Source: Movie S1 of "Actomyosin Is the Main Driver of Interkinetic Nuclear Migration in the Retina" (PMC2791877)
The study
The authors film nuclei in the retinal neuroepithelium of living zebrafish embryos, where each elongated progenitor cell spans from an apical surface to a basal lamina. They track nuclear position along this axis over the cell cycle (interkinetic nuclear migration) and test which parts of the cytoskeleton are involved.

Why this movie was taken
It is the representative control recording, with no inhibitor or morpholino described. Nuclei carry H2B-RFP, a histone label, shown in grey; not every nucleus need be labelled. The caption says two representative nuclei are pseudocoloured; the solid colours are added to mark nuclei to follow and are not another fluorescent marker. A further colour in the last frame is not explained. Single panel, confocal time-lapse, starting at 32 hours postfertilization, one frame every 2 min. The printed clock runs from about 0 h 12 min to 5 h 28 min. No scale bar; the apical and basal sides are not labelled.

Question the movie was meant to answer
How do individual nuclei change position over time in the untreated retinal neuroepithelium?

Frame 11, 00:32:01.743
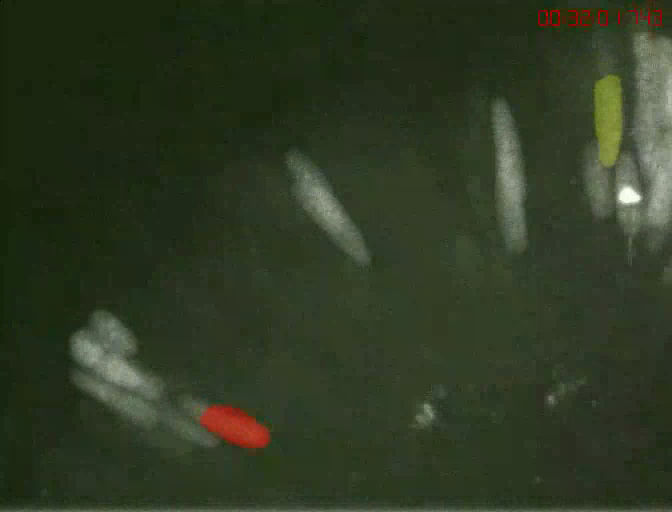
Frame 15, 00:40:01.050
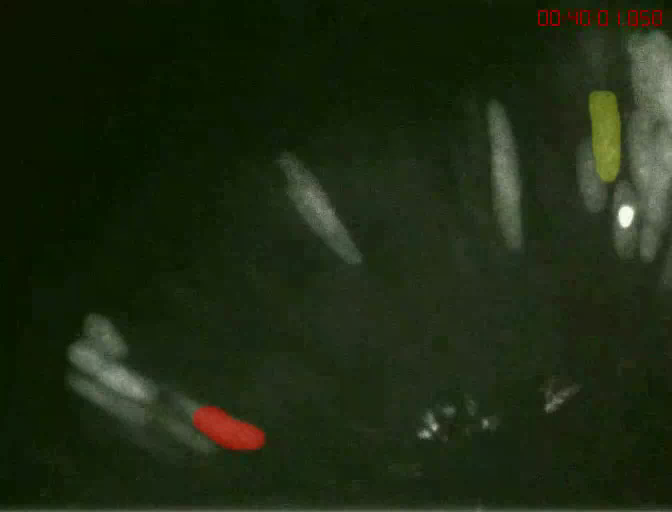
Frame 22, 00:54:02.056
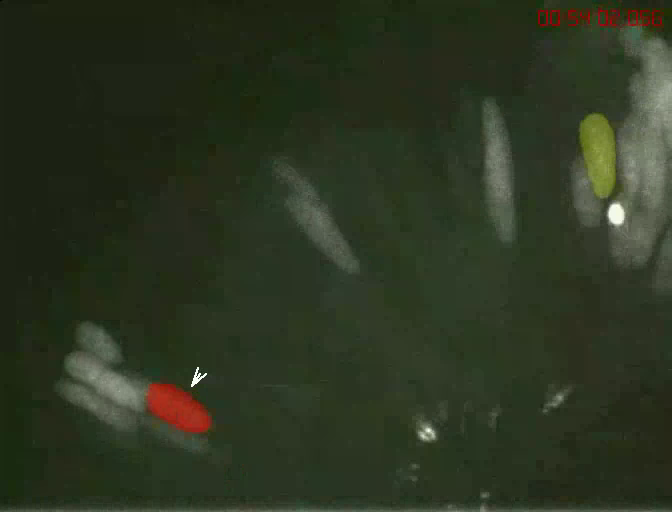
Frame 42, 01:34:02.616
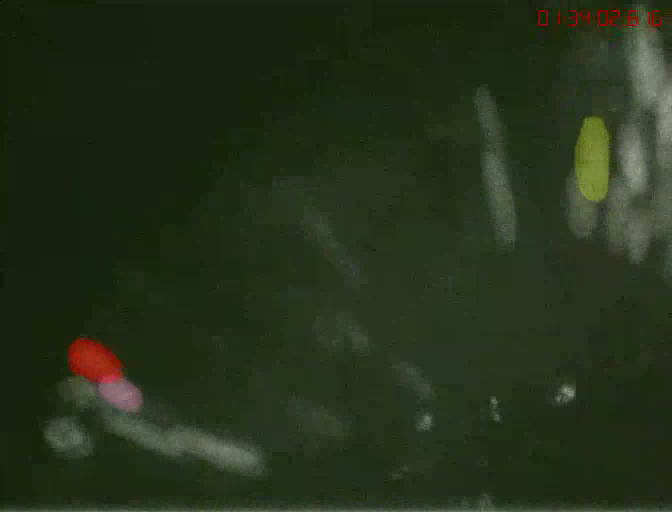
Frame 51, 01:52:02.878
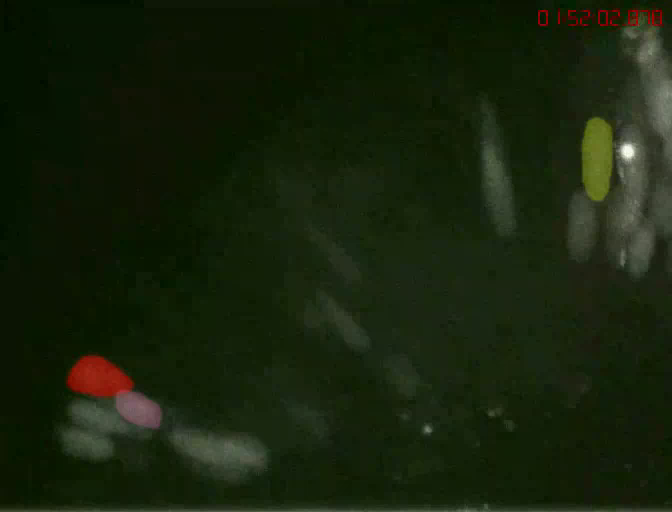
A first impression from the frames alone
An interphase nucleus is displaced about one nuclear length basally as its neighbour runs apically. Seen: while the tracked nucleus runs to the edge and rounds, a long neighbouring nucleus goes from lying among the apical nuclei to lying well basal of them by frame 32. This takes about 20 minutes, so it is much faster than the other basal drifts in the movie. Inference: arrival and swelling of pre-mitotic nuclei could squeeze interphase nuclei out of the apical zone, coupling one cell's active run to another's passive basal move. Two nuclei rounding together at this spot would make the push strong. Active basal transport, or two overlapping nuclei separating, could look the same.

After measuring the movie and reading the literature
A nucleus drops basally between two mitotic neighbours
In one event in the living fish retina, a nucleus that had sat still near the apical surface for over 20 minutes slid almost one nuclear length away from it in about 12 minutes, just as one neighbour arrived to divide and another rounded up beside it; whether they pushed it is untested.

The causal claim cannot be tested on this file: there is no depth, no membrane label and no perturbation, and no clear repeat was found in 5 other movies, of which only 2 had a usable run. What follows is one event in one nucleus.

In this pseudostratified epithelium nuclei must reach the apical surface to divide, so every arrival has to be fitted in among nuclei already there. The reader saw an interphase nucleus leave the apical cluster while the marked nucleus ran in. The pixels confirm this. For over 20 minutes the bright unmarked nucleus sits with its centre within about 5 px. Between frames 26 and 32 it slides about 60 px basally, roughly 0.85 of its length, with both ends moving. Reference nuclei drift slowly in a different direction, so tissue motion does not explain it.

The timing narrows the interpretation. The incoming nucleus meets the basal end of the bright one, in projection, at frames 21-22, yet the bright one does not move. It starts only at frames 26-27, when the runner has slid alongside and is filling the apical zone. Over the same frames a third nucleus on the opposite flank shortens and widens from about 88 x 20 to 40 x 36 px and later divides. The bright nucleus then holds through metaphase and may step again as the cells separate; nuclei overlap there, so that step is insecure. Squeezing by local crowding fits better than a head-on push, but it is inference, about even odds.

The main rival is the nucleus's own basal move. The paper reports rare, fast basal movements in controls, usually soon after division, and this nucleus might be a recent daughter born before the movie.

Repeats are weak or negative. In the colcemide run of Movie S12 the neighbour retreats slightly, with overlap; in the centrin2 morphant run of Movie S8 no clear displacement is seen. A third mitosis in Movie S1 is suggestive only.

The idea is not new. The source Discussion says nuclei are 'pushed away to make room for others' and invokes nudges from neighbours; the passages and the two figures I opened show no paired event. Apical crowding as driver of basal drift was supported at population level in this tissue, where neighbour speeds were nevertheless uncorrelated, including at two-minute lags (PMC7538155). In mouse, rounding stores energy that propels the dividing cell's own daughters (PMC5931692). What remains is a single-cell example with an informative delay: a new case of a known kind.

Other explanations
1. The neighbour's own persistent basal move in early G1, about 32%. For: the paper reports rare control basal moves, about 7 min and 18 +/- 8 um, usually soon after division, and this nucleus starts among apical nuclei, so it could be a recent daughter; mouse daughters can leave late, 58 +/- 17 min (PMC5931692). Against: it had been apical for about 50 min since the first frame; its birth is before the movie, so this cannot be settled.

2. Coincidence with stochastic jitter, about 10%. For: the paper finds most motion stochastic, and there is only one event. Against: about 60 px in 12 min after a 24-min stretch within about 5 px.

3. Overlapping nuclei separating, or an identity switch, about 5% for the first step and clearly more for the second. For: dim nuclei overlap on the basal side. Against: one bright body is followed every frame.

4. Tissue drift or refocusing, about 3%. Against: reference nuclei do not move basally. Local tilt in depth is not excluded.

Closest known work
Nearest opened: PMC7538155 (passages; Azizi et al. 2020, zebrafish retina). Same tissue; supports crowding-driven basal drift of the population. Differs: searched for neighbour speed coupling, including lags of +/-2 min, and found none; the lag here is 8-12 min from apparent contact, outside that test. Left as new: one single-cell example with a delay.

PMC2791877 (source, opened): proposes nuclei are pushed from the apical side and nudged by neighbours; no single paired event in the text and figures examined.

PMC5931692 (opened, passages; Shinoda et al. 2018, mouse): M-phase rounding pushes subapical processes sideways and their recoil propels the daughters basally. Differs: the dividing cell's own daughters move, not a bystander; it argues against simple soma collision. It also reports simulated direct nucleus-nucleus repulsion deeper than 10 um.

PMC4309187 (opened, passages; 2015 review): cites Sauer 1935, Norden 2009, Kosodo 2011 and Leung 2011 for passive basal movement dependent on apical movement of other cells.

PMC3201665 (Leung et al. 2011): could not be opened, so it may already show such pairs. As cited in PMC7538155, blocking replication removes G2 runs and slows the motion of other nuclei.

PMC8356022 (abstract only): photoreceptor nuclei likely passively displaced basally by neighbouring nuclei in mouse retina.

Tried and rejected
Collision push: rejected in its simple form for this event, because the neighbour stays put 4-6 frames after its basal end is met in projection. Tissue drift: rejected. Repeat in S8: no clear displacement by eye; the kymograph's mask failed and is not used. Repeat in S12: small and confounded by overlap. Second apical run in Movie S1 (upper nucleus, f73-96): no touching labelled neighbour, not testable. Third mitosis in the same arm (f76-86): suggestive, identities ambiguous. Watershed tracking of the whole cluster was unstable; its values serve only for the rounding trend. A count of basal moves without apical arrivals nearby was not made.

